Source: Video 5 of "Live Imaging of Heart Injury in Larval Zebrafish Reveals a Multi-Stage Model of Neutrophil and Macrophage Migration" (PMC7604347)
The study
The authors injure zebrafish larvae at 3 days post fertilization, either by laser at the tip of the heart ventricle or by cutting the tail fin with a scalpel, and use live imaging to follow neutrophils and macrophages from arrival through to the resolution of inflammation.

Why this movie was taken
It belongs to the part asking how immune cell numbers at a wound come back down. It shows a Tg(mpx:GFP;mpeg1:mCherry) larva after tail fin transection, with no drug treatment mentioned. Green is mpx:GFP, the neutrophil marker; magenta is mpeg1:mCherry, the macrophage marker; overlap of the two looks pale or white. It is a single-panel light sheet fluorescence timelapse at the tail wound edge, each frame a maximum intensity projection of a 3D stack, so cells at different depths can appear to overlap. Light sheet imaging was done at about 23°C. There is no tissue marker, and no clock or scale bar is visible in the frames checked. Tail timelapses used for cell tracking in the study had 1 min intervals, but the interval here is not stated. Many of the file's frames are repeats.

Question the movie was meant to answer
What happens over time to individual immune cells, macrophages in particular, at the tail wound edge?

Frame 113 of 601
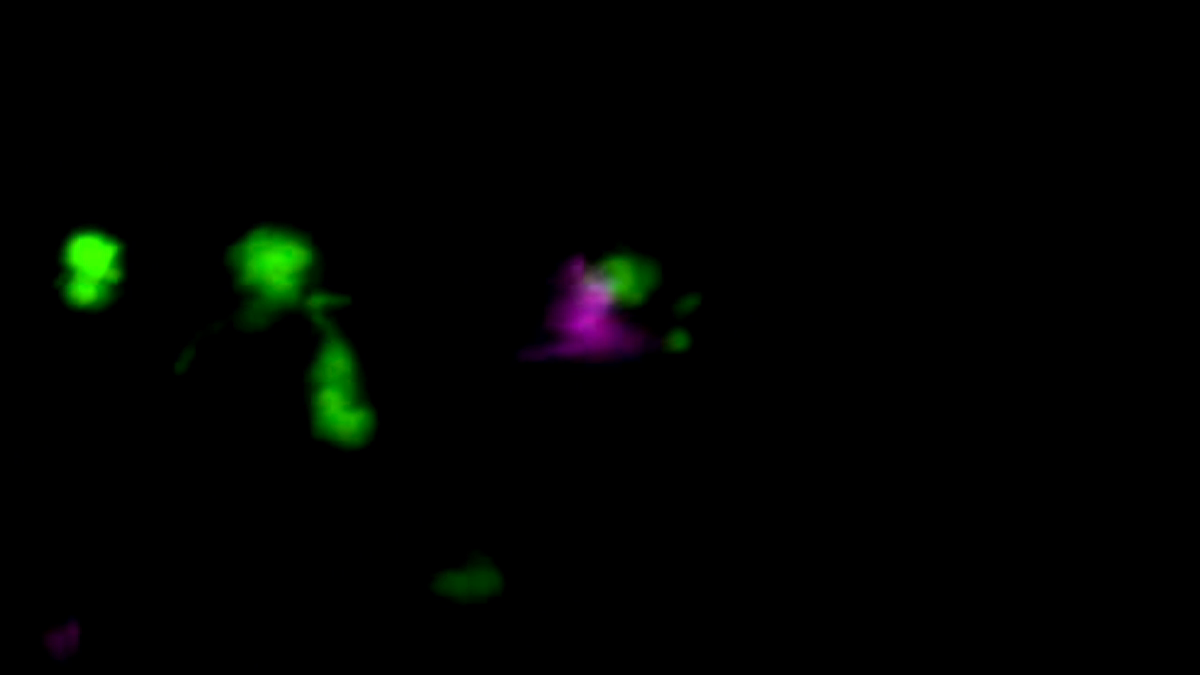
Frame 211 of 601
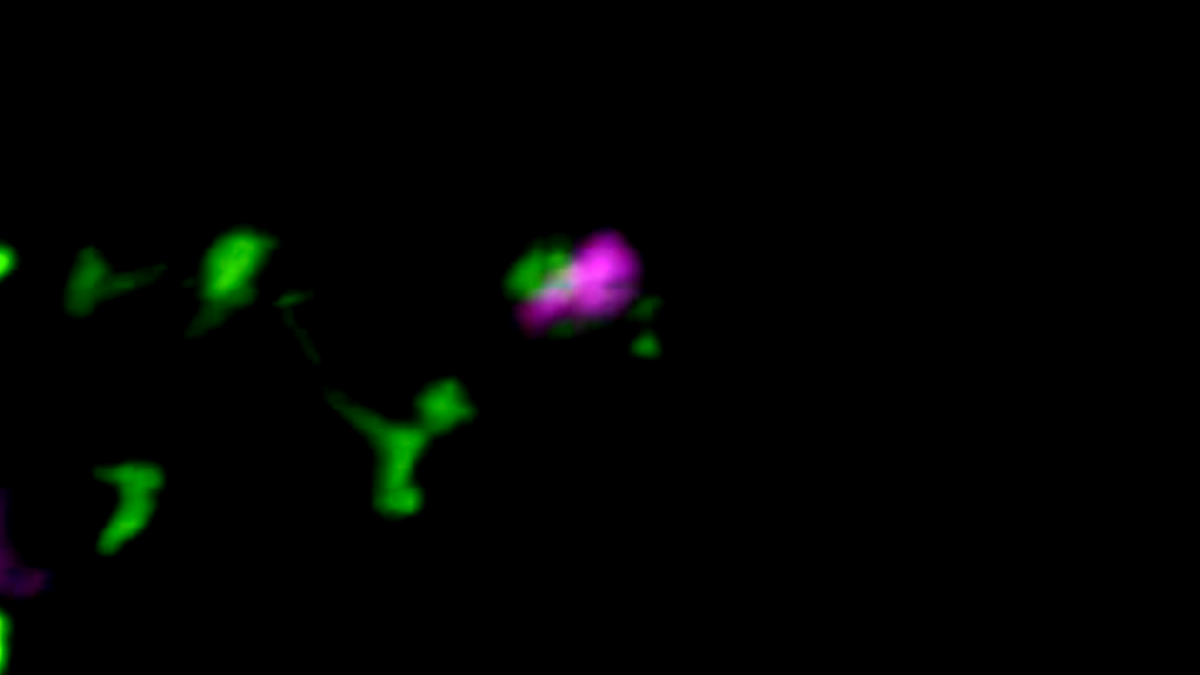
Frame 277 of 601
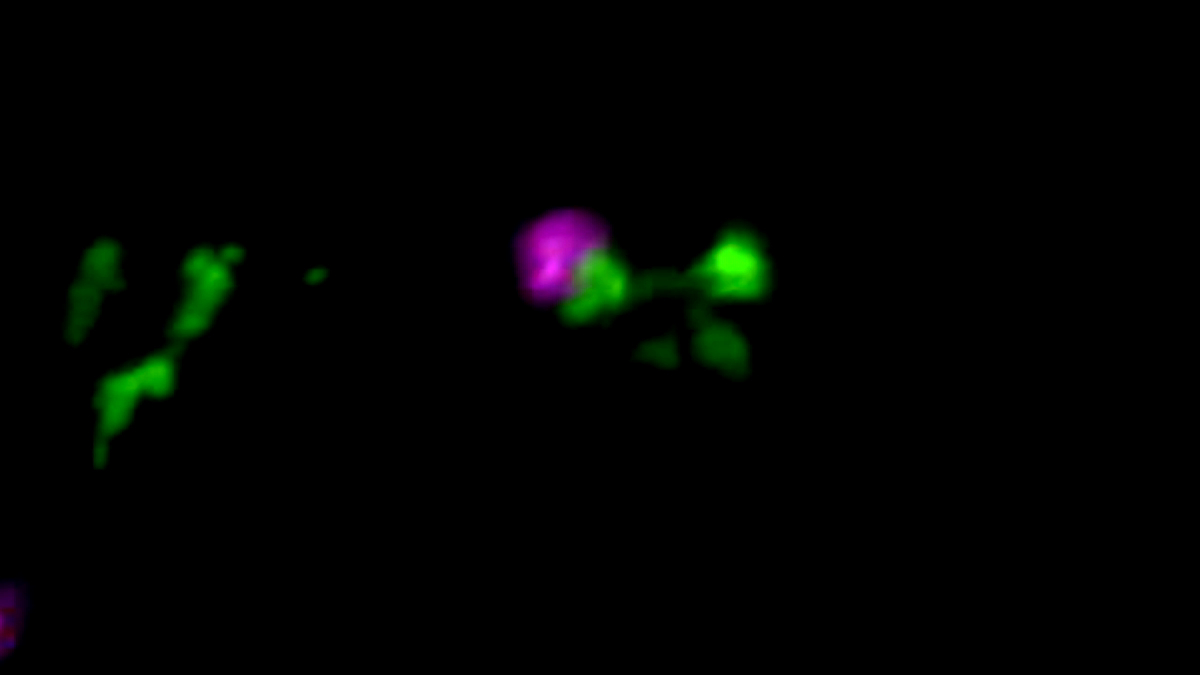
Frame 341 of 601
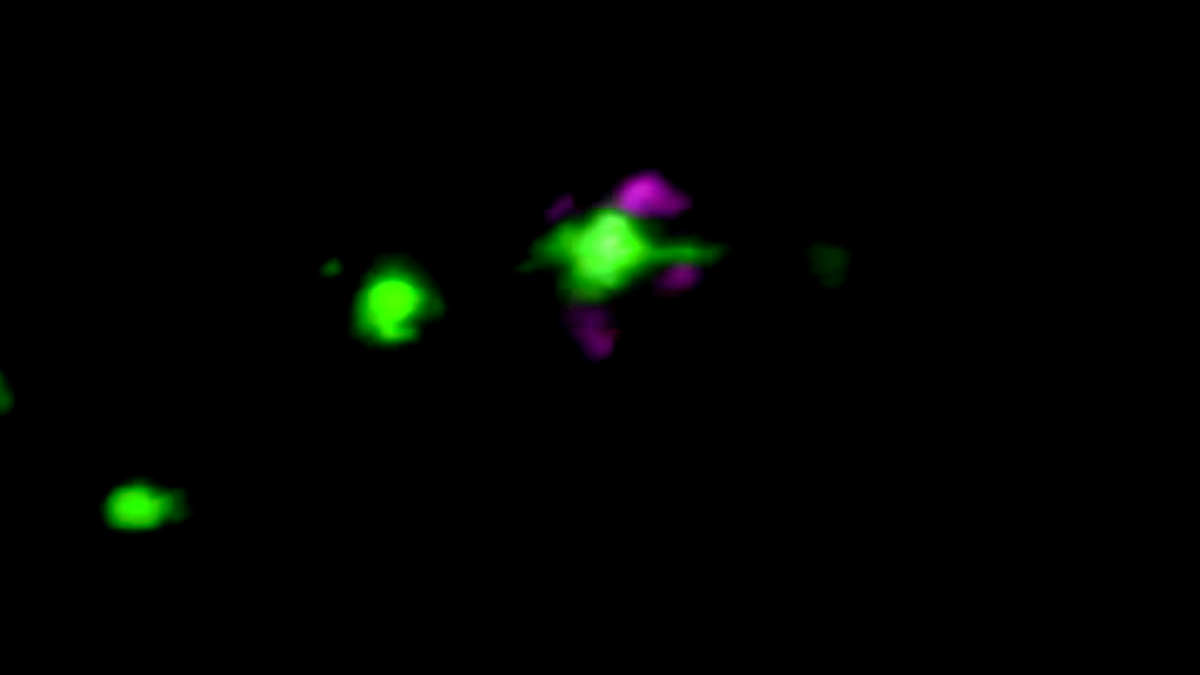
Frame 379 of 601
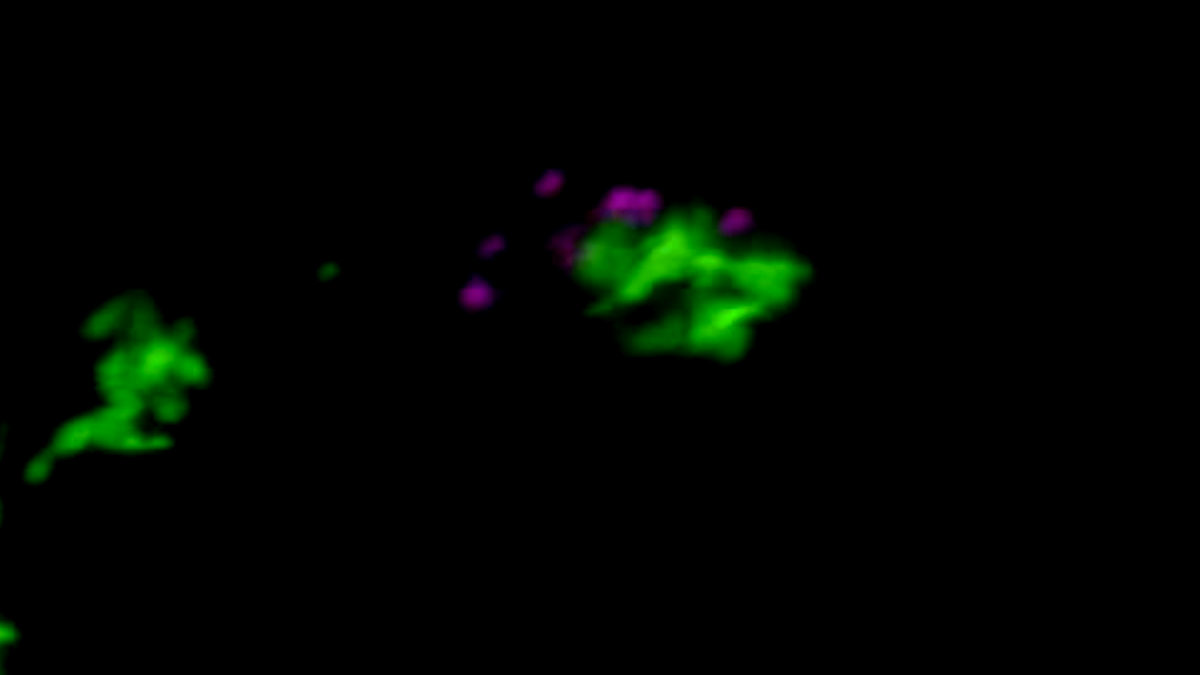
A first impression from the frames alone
A single macrophage rounds up, stays whole, then breaks into lasting fragments at the wound edge. Frames: the macrophage loses its spread base (113-211), stays a compact ball (237-277), is deformed (293-321), then appears as separate mpeg1:mCherry bodies (335-379) that never rejoin. Knowledge: falling cell numbers at wounds are usually attributed to neutrophil exit or death and to macrophage dispersal, so direct sight of macrophage death this early (labelled about 1 hour after the cut) is noteworthy. Inference: marker-retaining bodies fit apoptotic fragmentation better than simple lysis, but no death marker is present and the mode is unproven.

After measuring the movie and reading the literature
Wound macrophage rounds up, then breaks into pieces
In one cut fish fin, one macrophage balled up against a rounded neutrophil and later broke into pieces while neutrophils crowded it; the authors themselves labelled this a macrophage death.

What is missing comes first. There is no death dye, no 3D stack, no uncut fin and no second larva here, so the claim is about one macrophage in one recording, and how it died is untested.

That cell (1 of 1) does what the first reader described. It arrives branched and crawling. At frames 97-107 a rounded neutrophil sits on the wound edge beside small green bodies that do not move. The macrophage stretches to it, covers it at 109-117 and draws in. Solidity, which the running digital zoom does not affect, rises from 0.48-0.68 to 0.86.

It stays a single compact body in 19 of 19 time points from 211 to 289. From 285 neutrophils press over it and its outline is dented. Between 327 and 371 it separates into three to eight magenta bodies, the largest finally holding 40% of the signal. Two bodies stay almost still for about 22 time points beneath a neutrophil cluster. No motile macrophage re-forms.

Several measurements complicate this. Bodies touch again in projection at 337 and 357. About 60-75% of the magenta signal disappears during break-up, which weakens the choice of apoptosis over lysis. Neutrophil overlap was also high at 221-225 without harm, so crowding alone does not explain the break-up. The green patch on the macrophage shifts position, so engulfment is not shown. A late magenta speck lies within green at 521-567 but outside it at 581-589, so neutrophil uptake is not shown. The other bright macrophage enters only after the break-up and cannot serve as a same-frame control; steady fragment signal at 395-451 is the better argument against bleaching.

Repeats: 0 of 2 movies opened. Video 4 is the same larva and recording, with one insecure candidate. Video 13 showed none in the frames viewed.

The finding is the point of the movie. The caption, the supplement title and the Results all say macrophages die at the cut tail in small numbers. Figures 2 and 7 do not show it. The nearest other paper opened, PMC8298094, describes a pioneer neutrophil that rounds, fragments and seeds a swarm. What remains new is only an order of events in one cell: contact with a rounded neutrophil, balling up, crowding, break-up. It is real, labelled by the authors, and of modest interest.

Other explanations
(1) Living macrophage pulled apart only in projection, or pieces joined by thin bridges (8%): for, bodies touch again at 337 and 357; against, no large body returns over the following 20 or more time points.
(2) Pure lysis (20% as mode): for, the large signal loss; against, bright discrete bodies persist about 22 time points.
(3) Neutrophils dismantle or eat a living or dying macrophage (25% as contributor): for, green overlap is mostly higher at 285-323 (3,194-6,569 px) than at 229-281 (1,156-3,871 px); against, overlap was as high at 221-225 (4,254-4,655 px) without break-up, and the late magenta speck is within green at 521-567 (overlap 0.70-1.0) but barely moves and is outside green at 581-589.
(4) Phototoxicity or scalpel damage (15%): not excluded; no uninjured control. Later macrophages survive the same imaging.
(5) Focus change, bleaching or splicing (under 5%): only freezes and repeats found; fragment signal is steady at 395-451. The projection hides depth, so a focus contribution to the signal loss is not fully excluded.

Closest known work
PMC7604347 (source, opened): the same event, shown and named as macrophage death. Left as new: only the sequence and its neutrophil context, from one cell.
PMC8298094 (Isles 2021, opened in passages): in zebrafish a pioneer NEUTROPHIL stops, rounds, releases fragments and becomes a swarm centre. Same geometry; here the central cell is mpeg1-positive. The macrophage search returned reference-list hits only.
PMC7372224 (Poplimont 2020, opened in passages): neutrophils signal and cluster on contact with necrotic tissue; dying neutrophils at 20-60 min. No macrophage death in the passages read.
PMC5105078 (abstract only): neutrophil apoptosis and the role of macrophage clearance in zebrafish.

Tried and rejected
Video 4 as an independent repeat: same recording. Matching Video 4's zoomed views to Video 5 by correlation failed (best r 0.74, inconsistent scales), so its possible second case is placed only by frame counting. Fragment carried off by a neutrophil: not shown, speck stays at x 638-650 at 521-567 and leaves green. Rounded neutrophil as fixed internal cargo: not shown, offset shifts. A second macrophage as a same-frame bleaching control: rejected, it enters after the break-up. Real frame interval not recovered, so no durations in minutes.

